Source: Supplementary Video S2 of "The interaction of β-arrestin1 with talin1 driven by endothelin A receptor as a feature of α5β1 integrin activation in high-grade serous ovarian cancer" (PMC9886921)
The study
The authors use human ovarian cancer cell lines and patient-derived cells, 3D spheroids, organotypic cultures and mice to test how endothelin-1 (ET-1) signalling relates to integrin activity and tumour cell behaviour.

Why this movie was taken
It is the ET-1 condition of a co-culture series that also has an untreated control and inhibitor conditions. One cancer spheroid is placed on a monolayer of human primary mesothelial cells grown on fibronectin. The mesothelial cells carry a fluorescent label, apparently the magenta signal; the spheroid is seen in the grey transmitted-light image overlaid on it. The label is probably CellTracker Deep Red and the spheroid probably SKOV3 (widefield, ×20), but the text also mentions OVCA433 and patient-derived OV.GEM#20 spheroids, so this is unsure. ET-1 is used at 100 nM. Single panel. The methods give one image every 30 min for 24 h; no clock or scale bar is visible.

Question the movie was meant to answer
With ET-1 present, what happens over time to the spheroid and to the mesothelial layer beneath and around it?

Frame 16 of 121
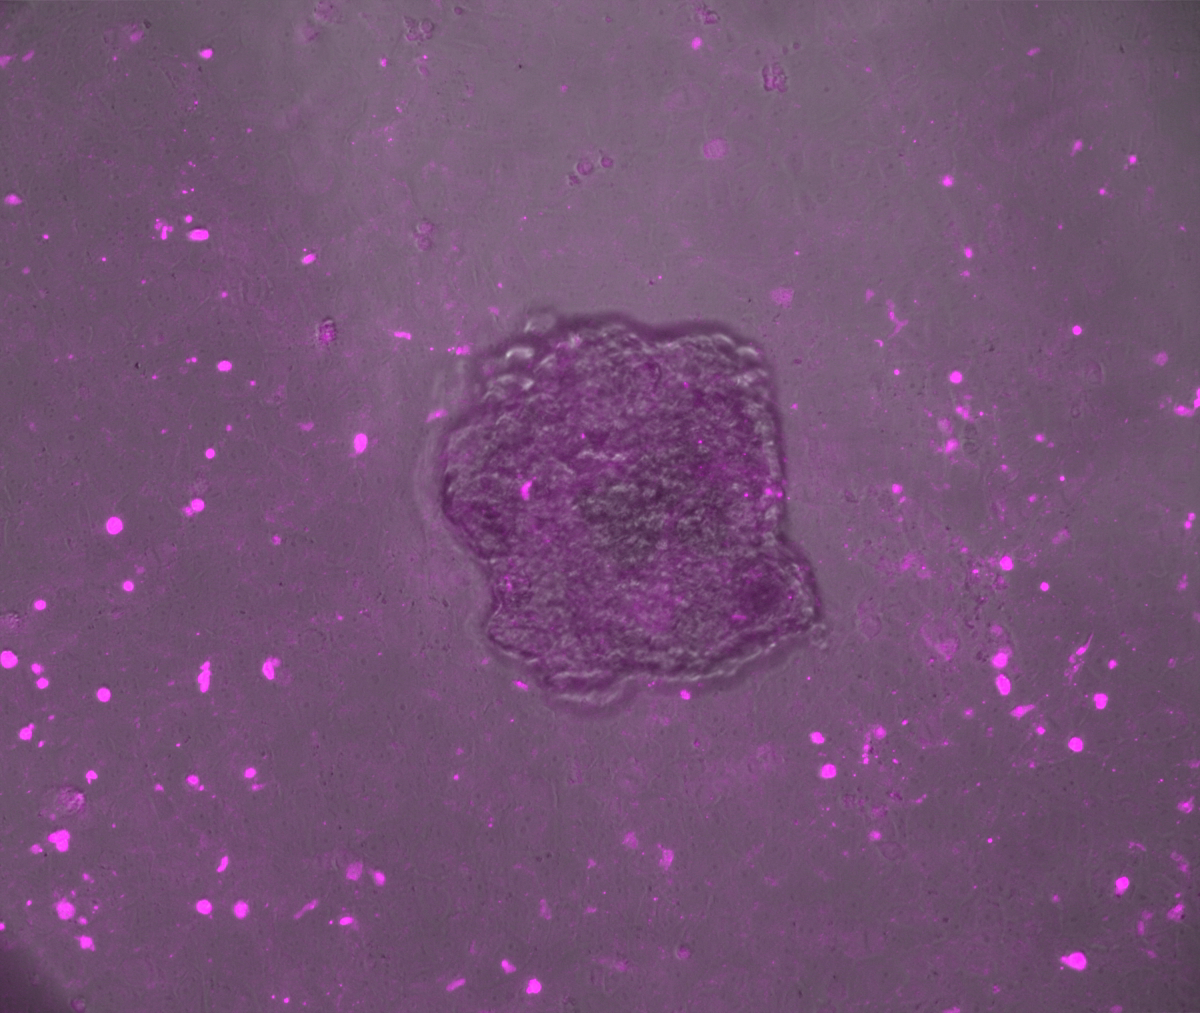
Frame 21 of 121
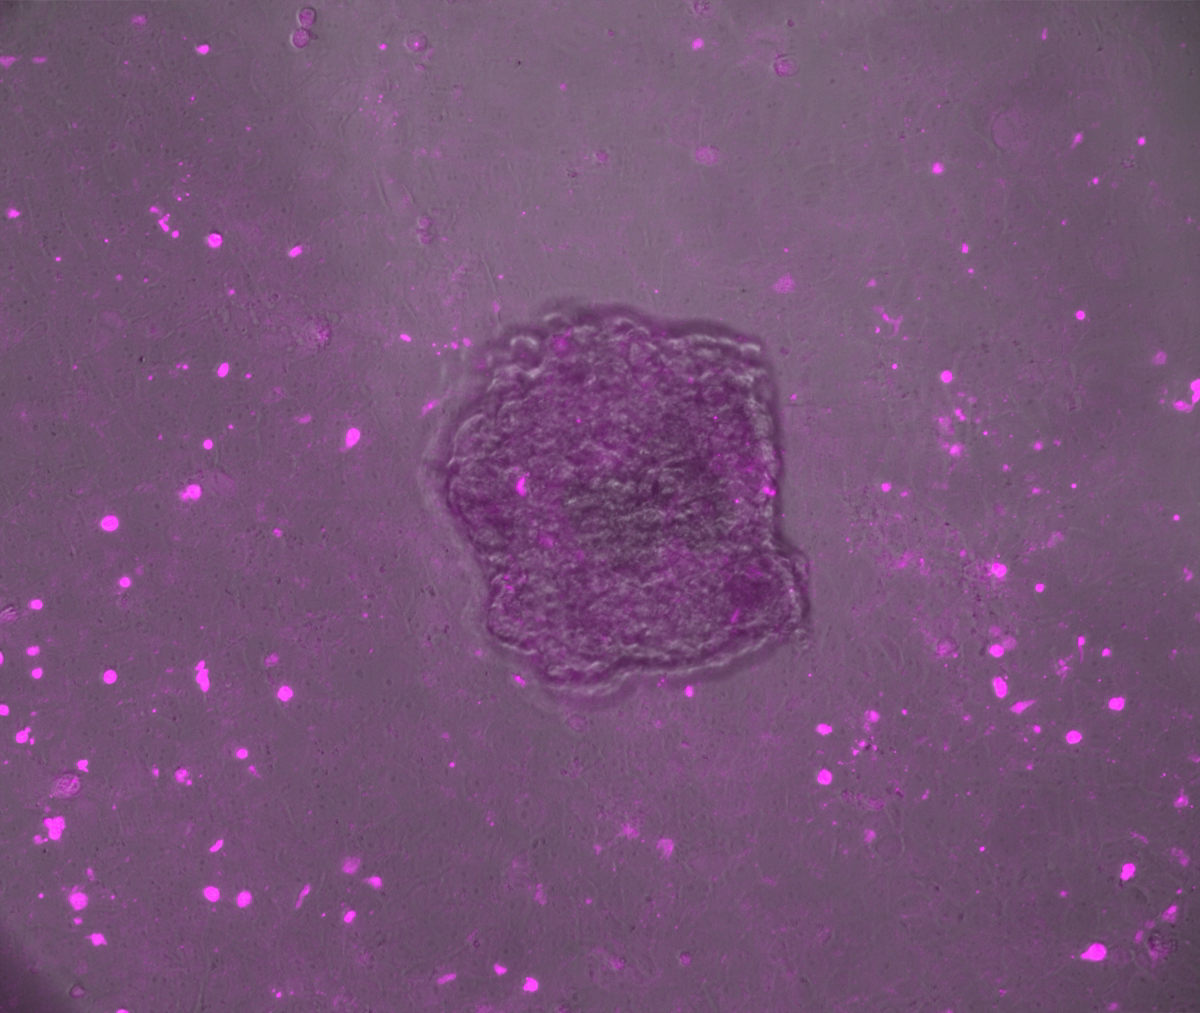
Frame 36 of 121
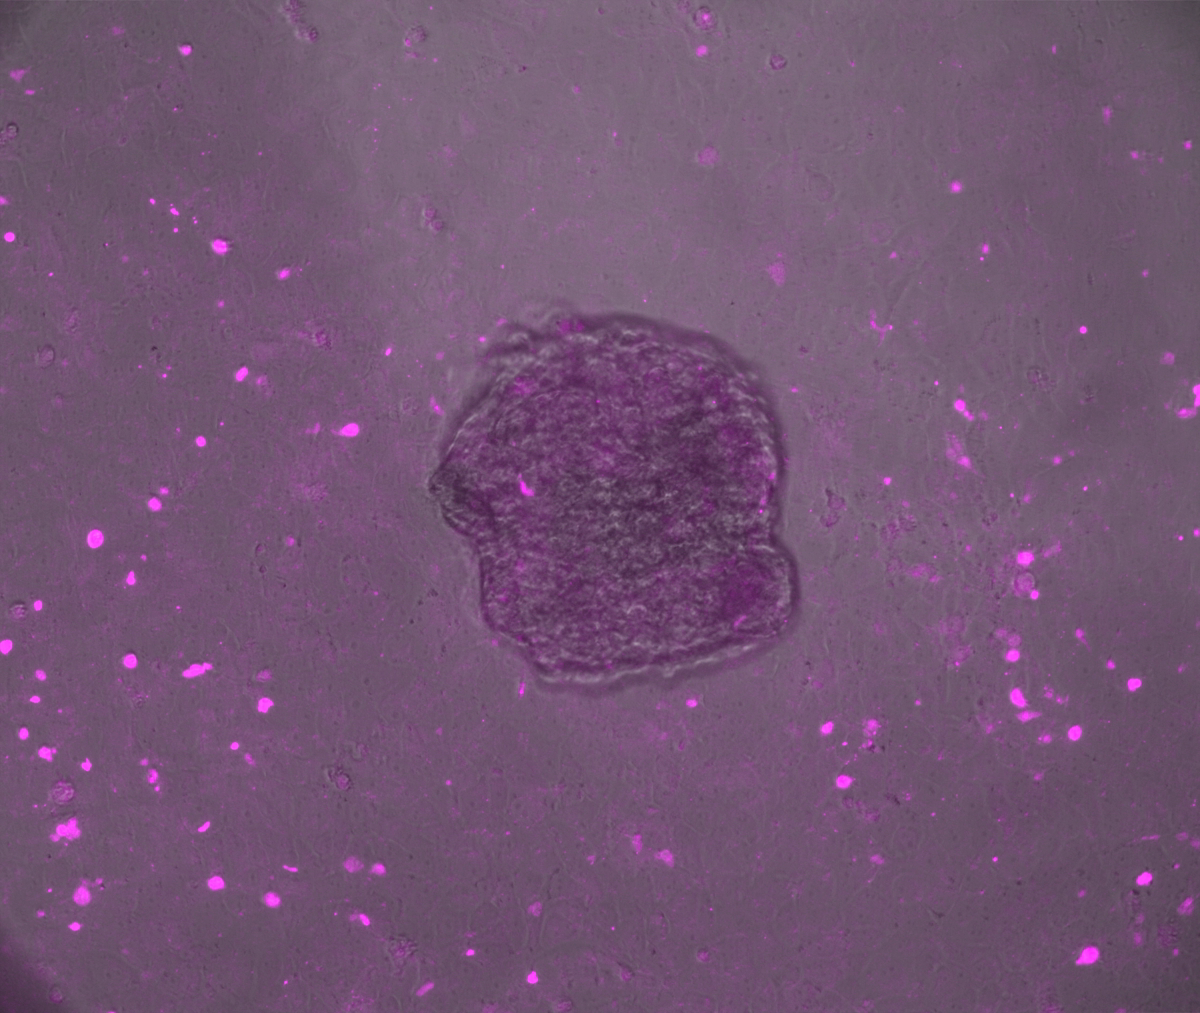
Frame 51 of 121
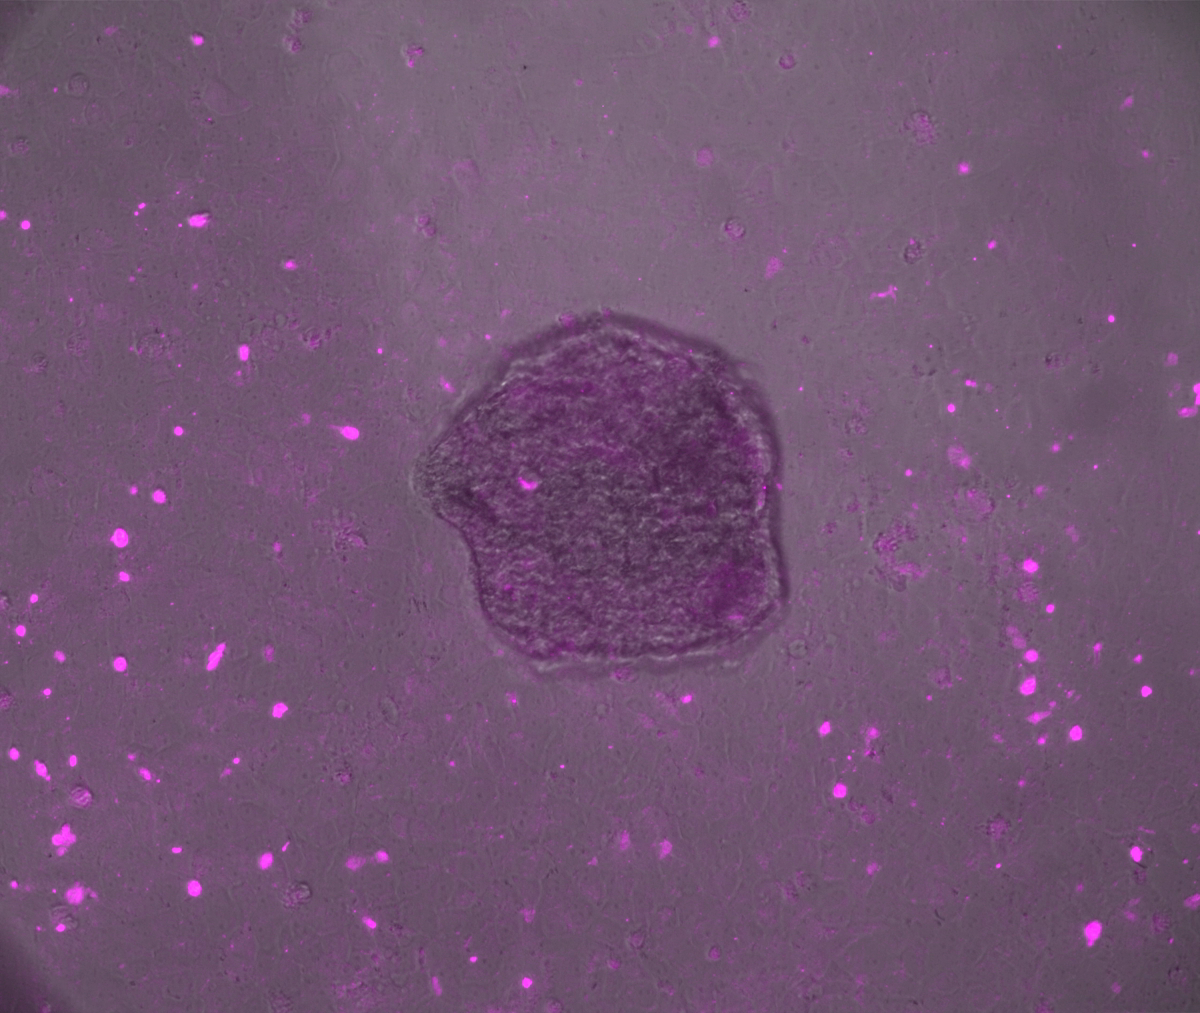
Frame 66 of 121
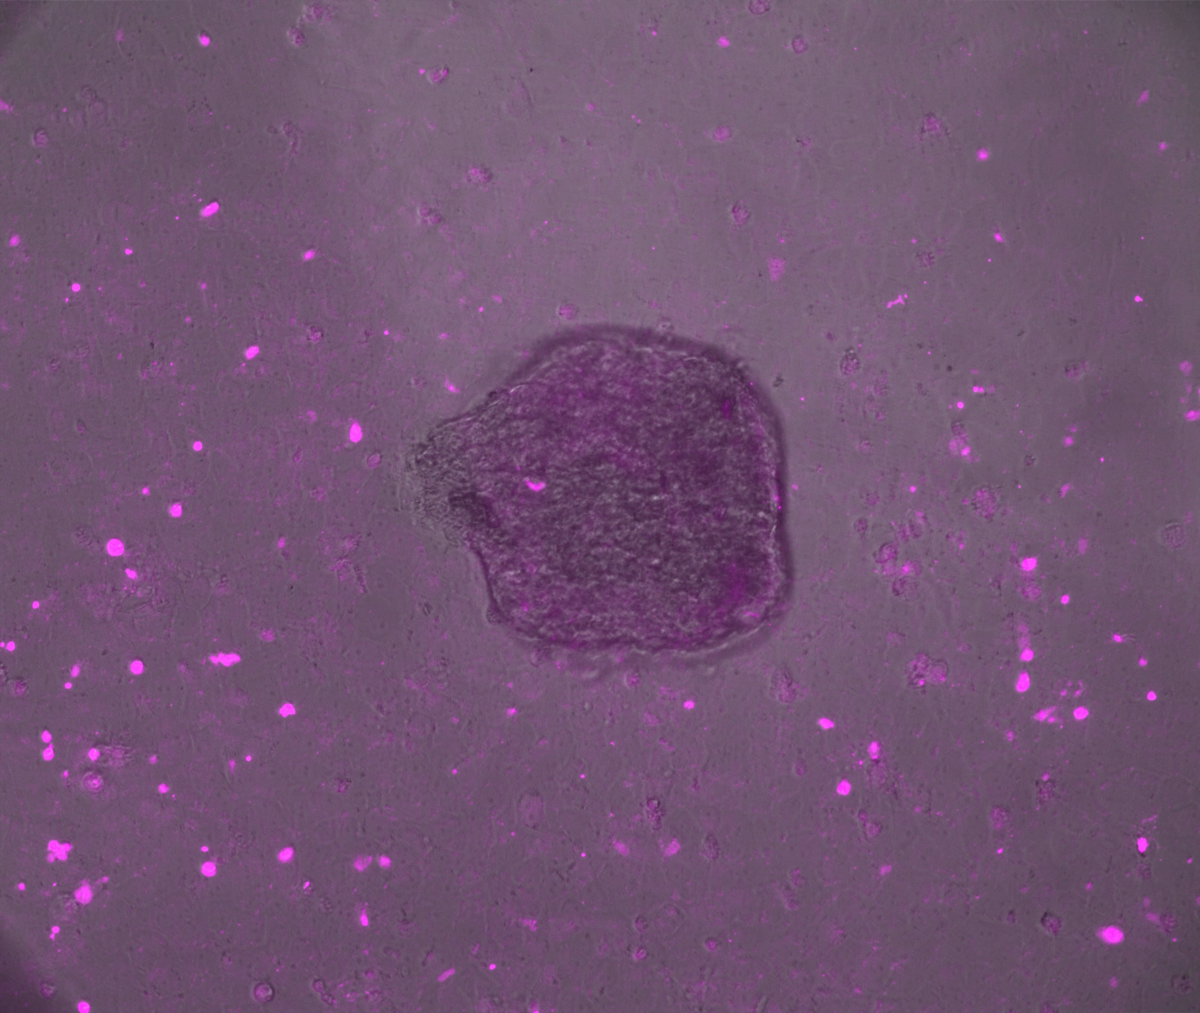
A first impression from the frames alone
A peripheral gap in the mesothelial layer precedes, and may choose, the spheroid's only early foothold. Seen: a small label-free gap appears on this flank around frames 25-36, a dark knob of cells bunches over it, and only from about frame 51 do pale granular cells spread there. The rest of the border stays smooth or compacts. The much larger central hole gives no visible outgrowth. Established: mesothelial cells shield matrix that cancer-cell integrins can grip. Inference: outward spreading may be set by where a gap meets the spheroid's edge rather than by total cleared area, so one rim defect would break the symmetry. Alternatively, the cancer cells in the knob were already more active and made the gap.

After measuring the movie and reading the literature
Small rim gap comes before first cell outgrowth
In one film of one cancer cell cluster, cells first spread outward where a small gap had opened in the underlying layer at the cluster's edge a few images earlier, but only 1 of 4 early edge patches was followed by such spreading and a spike from the cluster was there before the gap, so it is untested whether the gap chose the spot.

What decides the claim cannot be tested here: the cancer cells are unlabelled, there is no depth, and there is one ET-1 spheroid. What can be tested is the order of events, and that holds with limits.

The movie has about 24 true exposures, each held for five frames. With the mesothelial label separated from the grey image, the left flank has no gap at frames 16 or 21, a seed at 26, and a clear gap at 31 and 36 (588, then 1029 px) on the spheroid's edge. The border there becomes a dark, pointed knob in the same exposures. A granular skirt is clear by 51-56, and gap and skirt enlarge together to about 66. The lead is about 3-5 exposures, shorter if a fuzzy tip at frame 36 counts. The phase halo lowers apparent label around the whole edge but not to this depth. Against this, the coarse rim profile is weak until frame 66 (z -0.4 to -1.7 before), the gap dips at frame 46, and the texture measure also rises in background.

The proposed cause does not follow. A dark oblique spike leaves this flank at frames 21 and 26, before the gap passes threshold and 40-55 px from it. It resembles the first reader's refuting condition, though its owner cannot be assigned. Of four early rim sites with label-poor patches, only one gave an early skirt. The right-rim patches, at frame 1 and at 26-46, began as large as the left gap, yet nothing spread there until about 101-111. They were weaker and short-lived, and may be partly halo, so a deep, lasting gap as a requirement is not excluded. Late spreading at right begins where the rim looks rich in label.

The reading I prefer is that a flank with active cells opens the layer beside itself and then occupies the space. Patches already present in frame 1 speak against the spheroid making every one. Settling or tilting of a rounding spheroid would give the same order.

None of five other movies shows an early one-sided skirt; the untreated control has a large growing hole without one, but lacks ET-1.

The source paper measures total hole area at 24 h; its outline includes the left lobe but not its history. Clearing then spreading into the gap is known for ovarian and endometriotic spheroids. What remains is a single-case timing note.

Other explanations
1. The gap chooses the foothold (first reader), about 0.15. For: at this one site the gap precedes the clear skirt by about 3-5 exposures; the central hole gave no visible outgrowth. Against: the earlier spike; 3 of 4 early rim sites with patches had no early skirt (right patches lasted to frame 46, skirt there only from about 101-111), though these were smaller, shorter-lived and perhaps partly halo; late skirts at right and lower right form where the rim looks rich in label. Spreading beneath the spheroid cannot be seen, so the central hole's silence is weak evidence.
2. Shared cause, about 0.25: the spheroid rounds up (segmented area 129k to 112k px, frames 16-81) and tilts or settles so that the left flank touches first; gap and skirt both follow from contact. For: the bright halo at this flank is broad at 11-26 and shrinks as the knob forms. Against: no depth information, so neither shown nor excluded.
3. Optical artefact or chance patch, about 0.1. For: label and halo anti-correlate along the edge; the rim-profile z is weak before the skirt (-0.4 to -1.7); gap area dips to 642 px at frame 46. Against: the left gap is deeper than halo gives (0.72-0.76 against 0.84-0.88), keeps its place over successive exposures and grows.

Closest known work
Nearest: PMC8337086 (opened, passages): ovarian spheroids on LP-9 mesothelium; cells are cleared and the free space is filled by spreading cancer cells, and topological defects with net inward flow impede clearance. Same: clearing then spreading, and local layer state matters. Differs: orientation defects rather than holes, clearance rate rather than where one spheroid first spreads, no ET-1.
PMC12110144 (opened, passages): endometriosis spheroids create a gap into which their cells start to disperse; Ishikawa spheroids clear only beneath themselves and do not disperse. Differs: no rim-versus-centre analysis in the passages read.
PMC6769856 (opened, passages): KRT14-positive leader cells mediate clearance; supports a locally active cell as initiator. Differs: no gap timing in the passages read.
PMC6581915 (not opened, abstract only): immune cells use pre-existing weak spots in matrix; another system.
Left as new: only the one-case timing of a rim gap and a one-sided skirt.

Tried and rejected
Held frames: found and allowed for. Dark knob absorbing the label: unlikely, since the dark lower-right patch of the spheroid is rich in label. Phase halo as full cause of the left gap: too small. Large chance holes: none over 500 px far from the spheroid, smaller ones not counted. Rim profile as early evidence: weak before frame 66. Knob darkness as a time marker: uninformative, 0.64-0.73 at frames 1-81. Texture as sole skirt marker: not specific, background rises too, so timing was checked by eye. Segmentation becomes unreliable at bottom and right after about frame 96 because debris is included; late skirts rest on sight. Drift from bright spots was measured but not used for correction; windows are fixed and edge positions come from the segmentation.

